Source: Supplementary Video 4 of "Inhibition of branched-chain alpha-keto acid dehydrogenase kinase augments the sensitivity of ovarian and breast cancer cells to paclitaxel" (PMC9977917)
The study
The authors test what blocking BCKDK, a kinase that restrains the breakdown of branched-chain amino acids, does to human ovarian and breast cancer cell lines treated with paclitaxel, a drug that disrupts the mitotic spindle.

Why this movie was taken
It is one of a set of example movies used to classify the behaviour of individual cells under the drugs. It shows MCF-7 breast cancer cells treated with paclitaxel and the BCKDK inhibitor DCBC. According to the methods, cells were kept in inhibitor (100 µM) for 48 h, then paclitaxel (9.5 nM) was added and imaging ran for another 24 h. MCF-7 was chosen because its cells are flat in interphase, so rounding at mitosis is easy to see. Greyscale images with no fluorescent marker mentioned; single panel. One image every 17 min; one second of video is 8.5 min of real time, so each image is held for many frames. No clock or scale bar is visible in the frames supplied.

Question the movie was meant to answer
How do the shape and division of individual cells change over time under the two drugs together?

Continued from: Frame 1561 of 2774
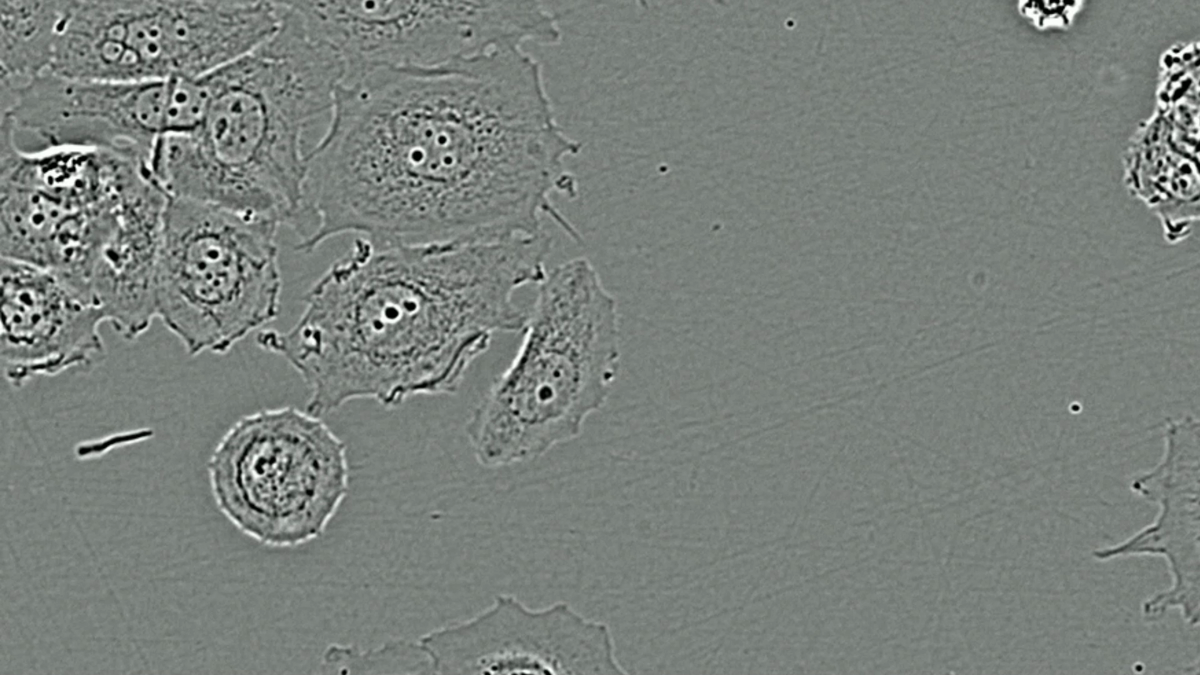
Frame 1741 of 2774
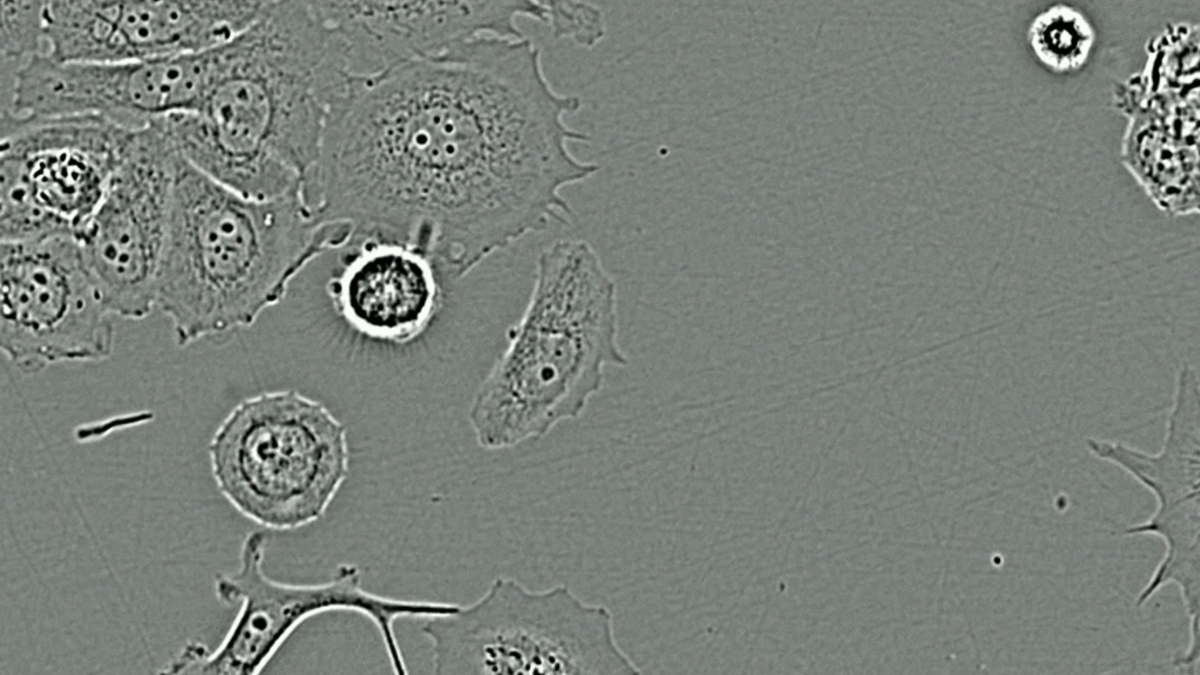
The arrowed cell has probably entered mitosis at last. It begins this roughly 50-minute interval flat, reaching past its outer neighbour and holding a thin strand to the lower daughter of the second division. Within 17 minutes it contracts to a small polygon, its contents coarsen and its nuclear boundary blurs while dense nucleoli remain, consistent with late prophase. By the next image it is a bright-rimmed sphere without discernible nucleoli, probably past nuclear envelope breakdown. Fine radial retraction fibres show where its adhesions were, and a thicker strand reaches the large cell above. No metaphase plate is visible, so spindle assembly and any paclitaxel effect remain unresolved; the small rim knobs may be blebs or retracted edge, not proof of death.

The lower daughter sends a ruffled protrusion into the vacated space, probably because contact no longer restrains it. A newly arrived, spindly cell near the disc-shaped cell stretches between long, concave-sided processes, suggesting strong contractile tension between adhesions. The disc-shaped cell remains undivided.

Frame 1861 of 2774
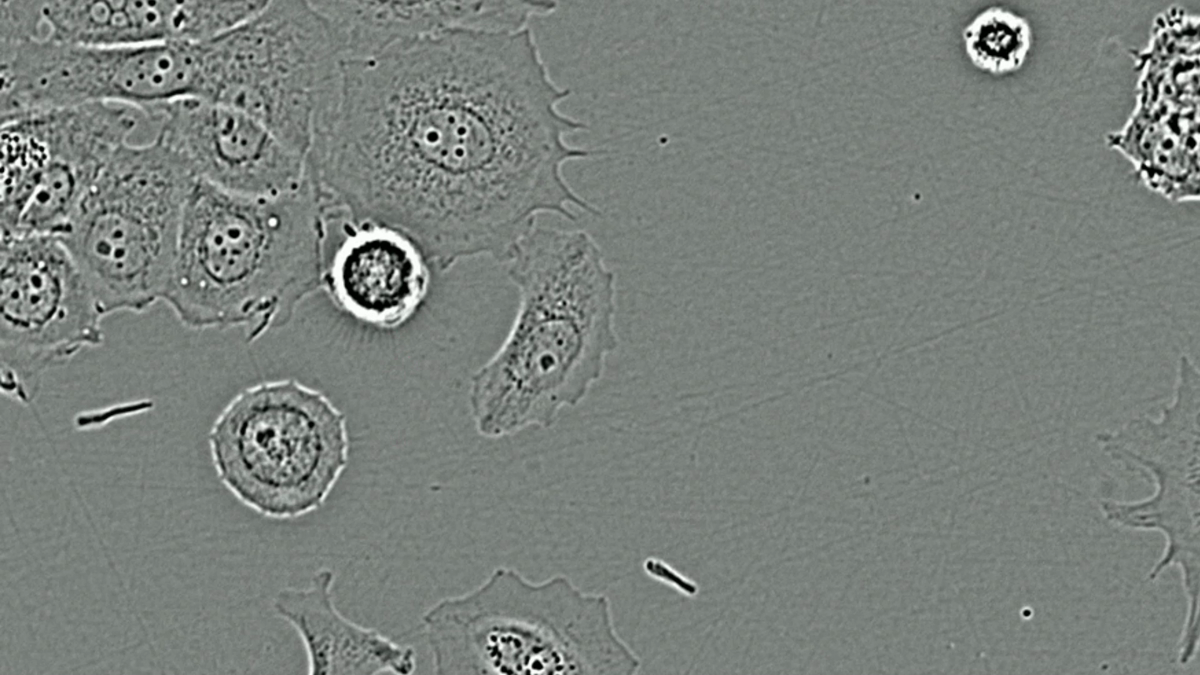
The arrowed cell remains in mitosis and has not yet divided, about 34 minutes after it was first seen rounded. Its smooth, bright rim shows a tense cortex; its contents stay coarse, then gather as a granular centre inside a dark ring, with no clear metaphase plate. The previous mitotic neighbour showed a plate within 17 minutes and was furrowing by now, so this cell is slower, probably because unattached kinetochores keep its checkpoint on. That would fit paclitaxel, but a plate seen face-on would look similar, and the delay is still short. Its thick strand to the large cell is gone, while short retraction fibres remain and no blebbing suggests death.

Flat neighbours exploit the vacated space. The lower daughter swaps its tapering process for a broad lamella that nearly reaches the sphere, and the large cell meets the elongated cell beside it. The spindly cell loses its long process and shortens, probably after an adhesion failed under tension. The disc-shaped cell is unchanged.

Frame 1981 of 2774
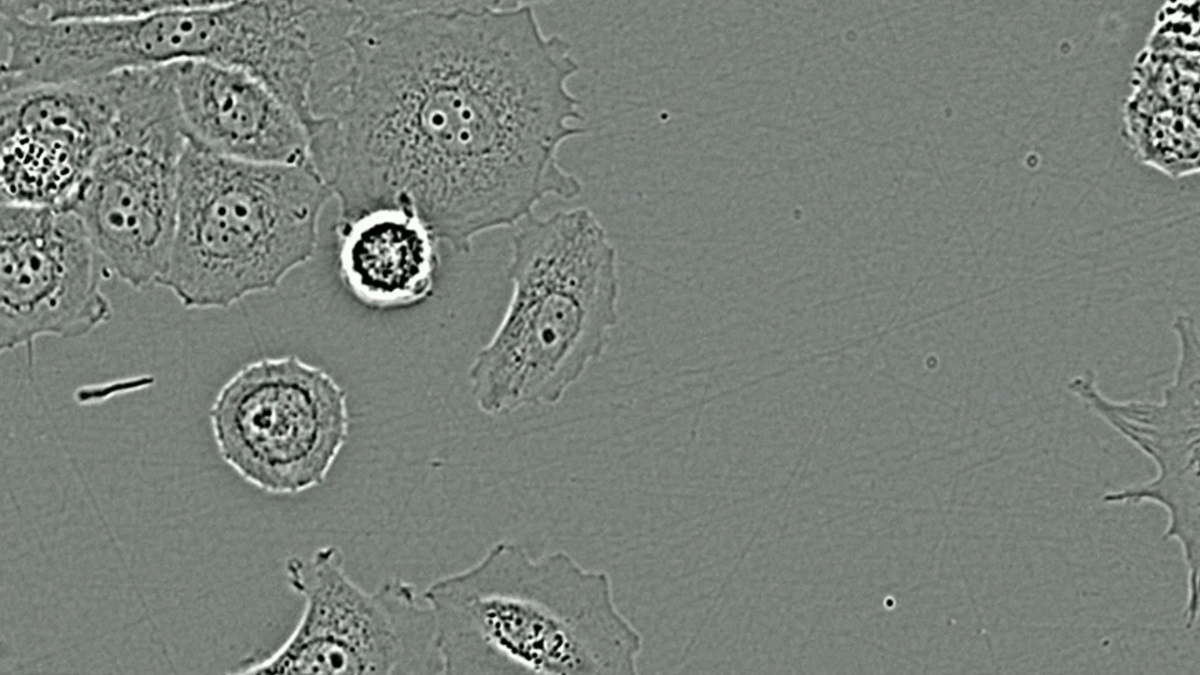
The arrowed cell is still held in mitosis, now about 68 minutes after it was first seen rounded. That is longer than the roughly 50 and 34 minutes the two earlier cells took from rounding to cleavage. Its contents stay coarse inside a ragged dark ring, and neither a clear plate nor a furrow appears. This probably reflects a spindle checkpoint kept active by poorly attached chromosomes, as paclitaxel would produce. A face-on plate is still possible, and the delay remains modest. The small dark knobs at its rim do not amount to the vigorous blebbing of apoptosis.

The lower daughter first extends its lamella to the sphere's edge, then withdraws it within the next 17 minutes, leaving a smooth, concave margin and a gap. Contact with the rounded cell was probably weak, and tension along the free edge pulled the lamella back. The spindly cell broadens in that same step and touches its flat neighbour, so it has probably rebuilt adhesions after its earlier shortening. The disc-shaped cell remains undivided.

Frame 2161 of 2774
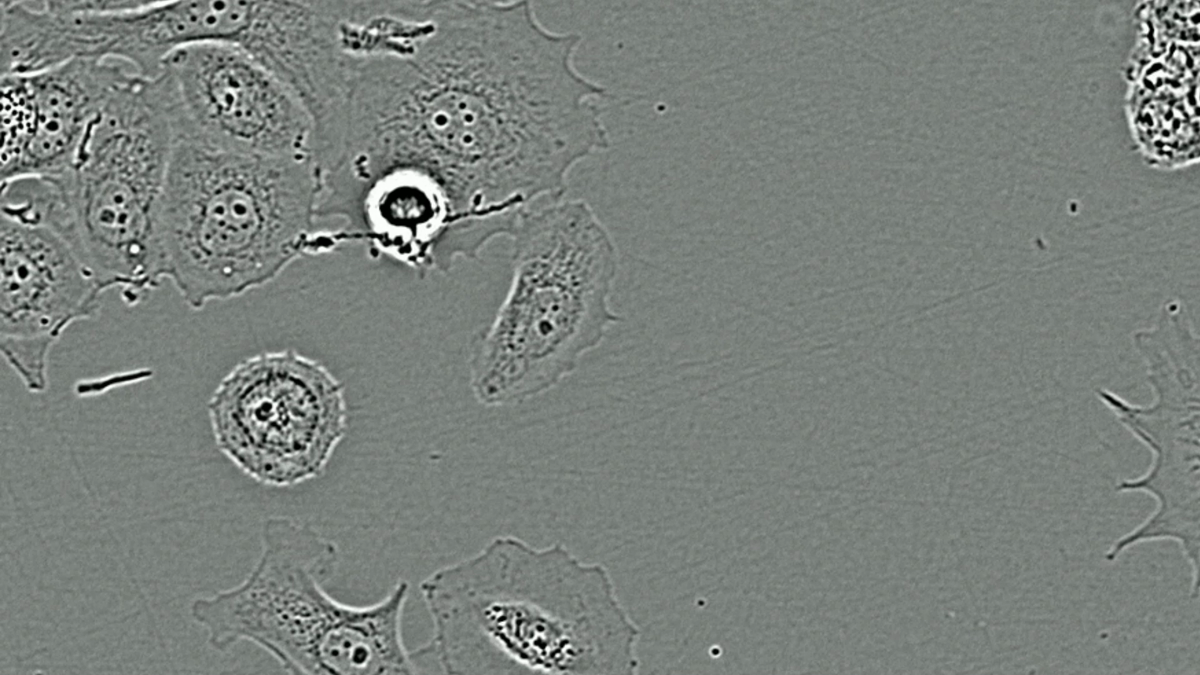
The arrowed cell loses its spherical shape without producing daughters, and its fate is unsettled. It is still a tense, round cell with scattered contents about 85 minutes after it was first seen rounded. Within the next 17 minutes its cortex draws into a few uneven lobes around dark, folded contents, and beaded strands run out from it. By the next image the lobes are gone and a smaller sphere remains, with a dense core and knobs clustered on one side. Brief lobing after a long mitosis fits an abortive attempt at multipolar cleavage: in other human cells, only about 37% of tripolar divisions produced three daughters (PMC10602348). Blebbing and condensation at the start of death would look similar in unlabelled cells, so death cannot be excluded, but the rim stays bright and unbroken.

Paclitaxel plausibly caused the delay; DCBC's contribution cannot be separated here.

The beaded strands, one reaching the lower daughter's edge, are probably retraction fibres left as the cell pulls in. That daughter spreads again toward the gap, while the spindly cell parts from its flat neighbour. The disc-shaped cell remains undivided.

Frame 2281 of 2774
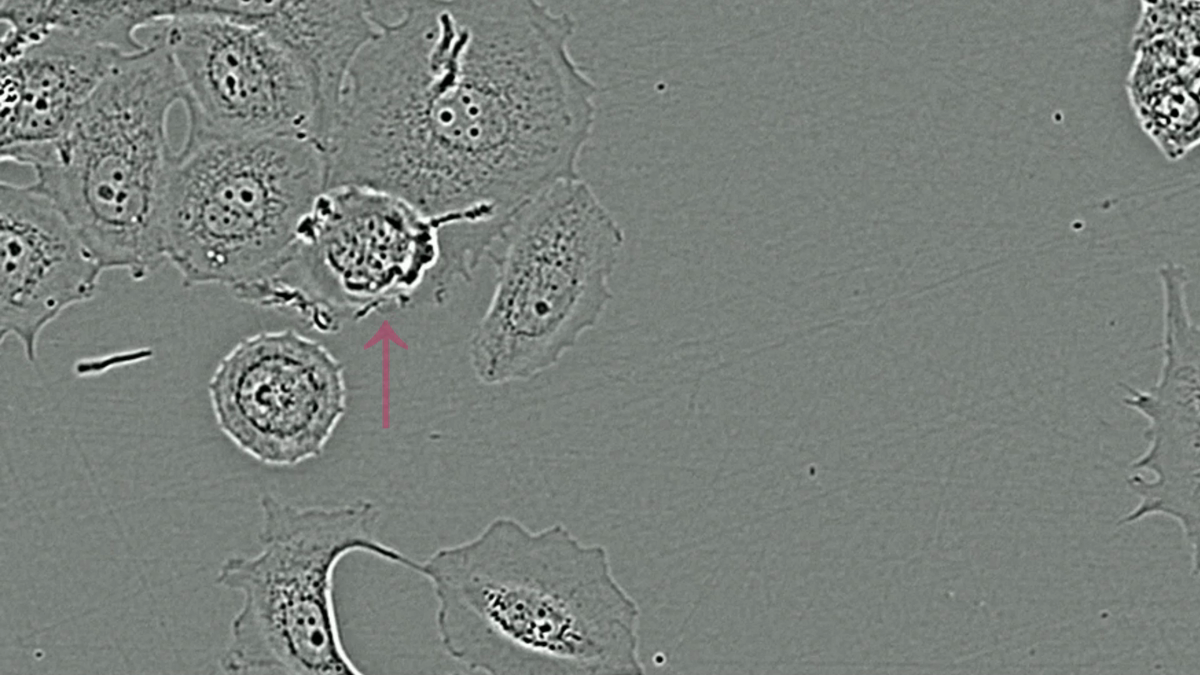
The arrowed cell is probably alive and leaving mitosis undivided. Within 17 minutes the small, dense sphere enlarges around a rounder granular centre and a frill of short protrusions grows from its lower edge. By the next image, about 2.5 hours after it was first seen rounded, its bright rim has collapsed. It respreads as a single body, with a thin sheet and thick ruffles around a speckled centre.

This fits mitotic slippage, in which slow cyclin B loss ends mitosis despite an active checkpoint. Alternatively, the earlier lobing was a cleavage attempt that failed, its lobes merging back into one cell. Either route would leave doubled DNA, often in micronuclei after paclitaxel, but the nuclei cannot be resolved. Swelling after membrane rupture would also flatten it, though the growing ruffles argue against that.

The spindly cell joins its flat neighbour, then pulls back into a taut, concave edge, leaving a thin tether. The disc-shaped cell remains undivided.

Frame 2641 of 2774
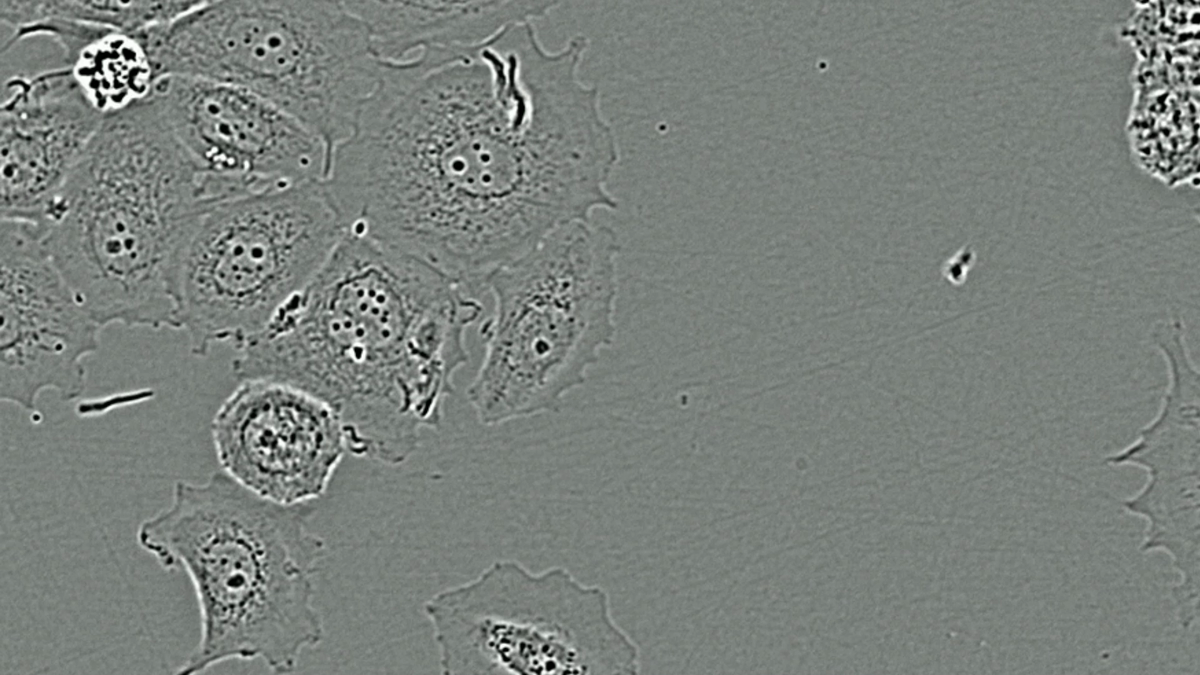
The arrowed cell is alive and back in interphase without dividing, which rules out both death and membrane rupture. Over about 100 minutes it respreads, and within the first 34 its speckled centre becomes a single oval nucleus with a traceable boundary. Many small specks give way to roughly ten distinct nucleoli, probably as ribosomal RNA transcription restarts. No second cell or nucleus separates from it, so mitotic slippage, or a failed cleavage, remains the best explanation. Doubled DNA is expected, but the nucleus is not obviously larger than its neighbour's, and micronuclei could be hidden. Thick ruffles thin as the cell flattens and reaches the disc-shaped cell.

The spindly cell loses its tether within 17 minutes, shortens, then spreads toward the disc-shaped cell and touches it, probably rebuilding adhesions after tension release. The disc-shaped cell becomes slightly angular where neighbours press it, still undivided.

At the cluster's far edge the granule-packed body disappears from beside its nucleus within one 17-minute step. In the same image a bright, coarse sphere of similar width, trailing dark strands, appears next to that cell and then moves onto the flat cells beside it. It is probably that body expelled or lifted free, as an engulfed or overlying cell could be, rather than a cell rounding for mitosis; a cell arriving from outside the field is also possible.

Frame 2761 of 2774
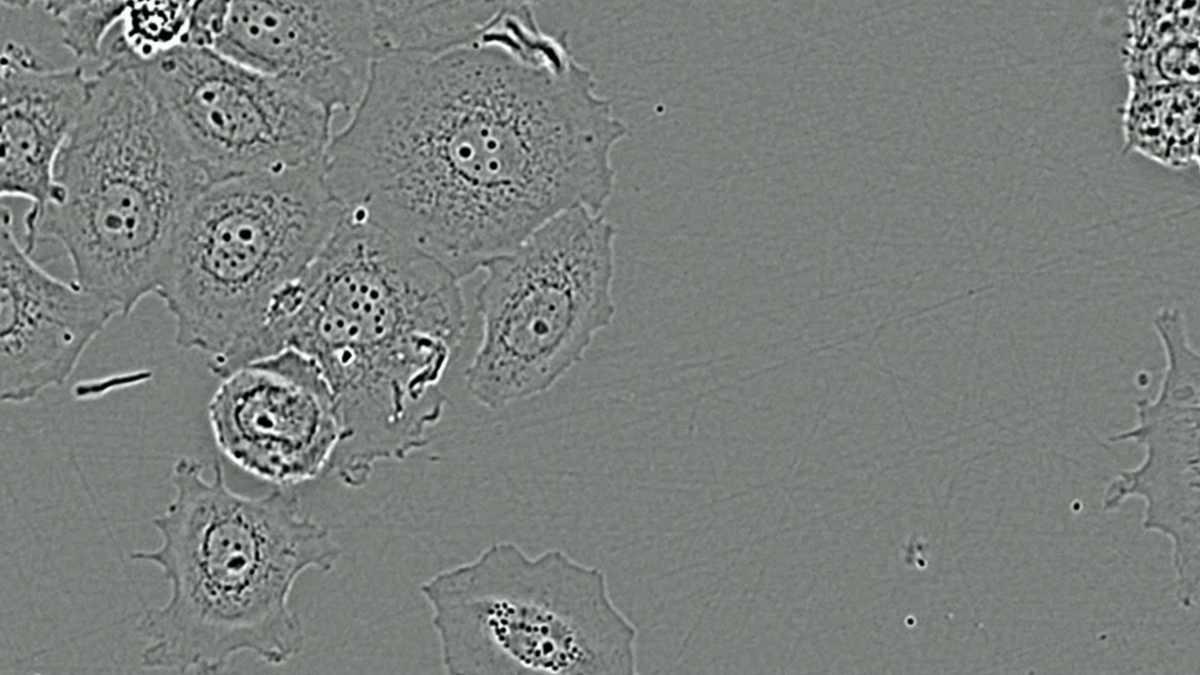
The arrowed cell holds its interphase state to the end of the movie, 34 minutes later. It keeps one oval nucleus with about ten distinct nucleoli, no furrow or second nucleus appears, and a thick ruffle persists along its outer margin. This strengthens mitotic slippage or failed cleavage, while two other cells divided after shorter mitoses. One slow failure among three fits low-dose paclitaxel, but without control cells DCBC's contribution stays unknown.

Contacts elsewhere remain weak. The spindly cell reaches the disc-shaped cell only through short horns, then lets go and becomes star-shaped, with concave edges between its remaining adhesions, as contractile tension would produce. In the last 17 minutes two flat cells at the cluster's far side pull apart, leaving taut, curved margins around a new gap.

The small sphere between flat cells stays bright and coarse, with no plate, furrow or respreading, and the cell that held the granule-packed body still lacks it. This supports a released, loosely attached body, perhaps a dying cell, over a mitotic one. The disc-shaped cell, its nucleus and nucleolus now clear, never divides, confirming that it was not arrested in mitosis.

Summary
MCF-7 cells spread flat in interphase, then release their adhesions and round up for mitosis. The spindle checkpoint normally holds them there until chromosomes attach, after which they divide and flatten. Over about 13 h, three cells entered mitosis convincingly. The first was round by about 1 h and cleaved about 50 minutes after balling up. The second rounded at about 3.1 h, showed a probable metaphase plate at 3.4 h and furrowed at 3.7 h. Both pairs of daughters respread and rebuilt nuclei. The arrowed cell, with three nucleoli, stayed in interphase until it rounded at about 8.2 h. It never showed a clear plate. It became lobed and then small and dense between 9.9 and 10.2 h, but it respread as one cell by 10.8 h. By 12.5 h it had one visible nucleus with about ten nucleoli. Paclitaxel plausibly caused this, probably by slowing chromosome attachment and so prolonging the checkpoint. A small, coarse sphere seen late at the cluster's far side was probably a granule-packed body freed from a neighbouring cell, not a fourth mitosis.

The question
The movie answers partly. The arrowed cell was flat at frame 1321, round from about 1741 (still so at 1981), lobed and then shrunken by 2161, and respreading at 2281. It was flat and undivided at 2641 and 2761. It therefore spent about 2.5 h rounded and left mitosis without dividing, by slippage or failed cleavage; the authors' supplement lists this movie as rounding then re-flattening without dividing. Two neighbours still divided, by frames 421 and 841, so the drugs did not block every division. In the companion movie with paclitaxel alone, one MCF-7 cell rounds and is still round about 10 h later, at the end, which is the contrast these examples were chosen to show. The movie cannot show spindle structure, DNA content or later survival. It covers about 13 of the 24 h and has no control or single-drug cells, and a few chosen cells cannot separate DCBC's effect from paclitaxel's.

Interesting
First, the arrowed cell became lobed before respreading, then went from three nucleoli to about ten. It may have attempted a multipolar cleavage that failed, and doubled DNA may give more nucleolar sites. I am confident of the lobing and the count but not the cause, because newly formed nucleoli are often numerous before they fuse. Live imaging of labelled histone, tubulin and fibrillarin would test this.

Second, the disc-shaped cell kept its nucleus and nucleolus but stayed compact throughout, while its neighbours spread. It may have poor adhesion or be growth-arrested. I am sure it persisted, not why. Staining for paxillin, actin, p21 and Ki-67 would help.

Third, an isolated flat cell below the cluster kept many dense granules concentrated in its nuclear region and barely moved for 13 h. These could be numerous nucleoli, micronuclei from an earlier failed mitosis, or overlying lysosomes or lipid droplets. My confidence in any one is low. DNA, lamin, fibrillarin, LAMP1 and lipid stains would distinguish them.

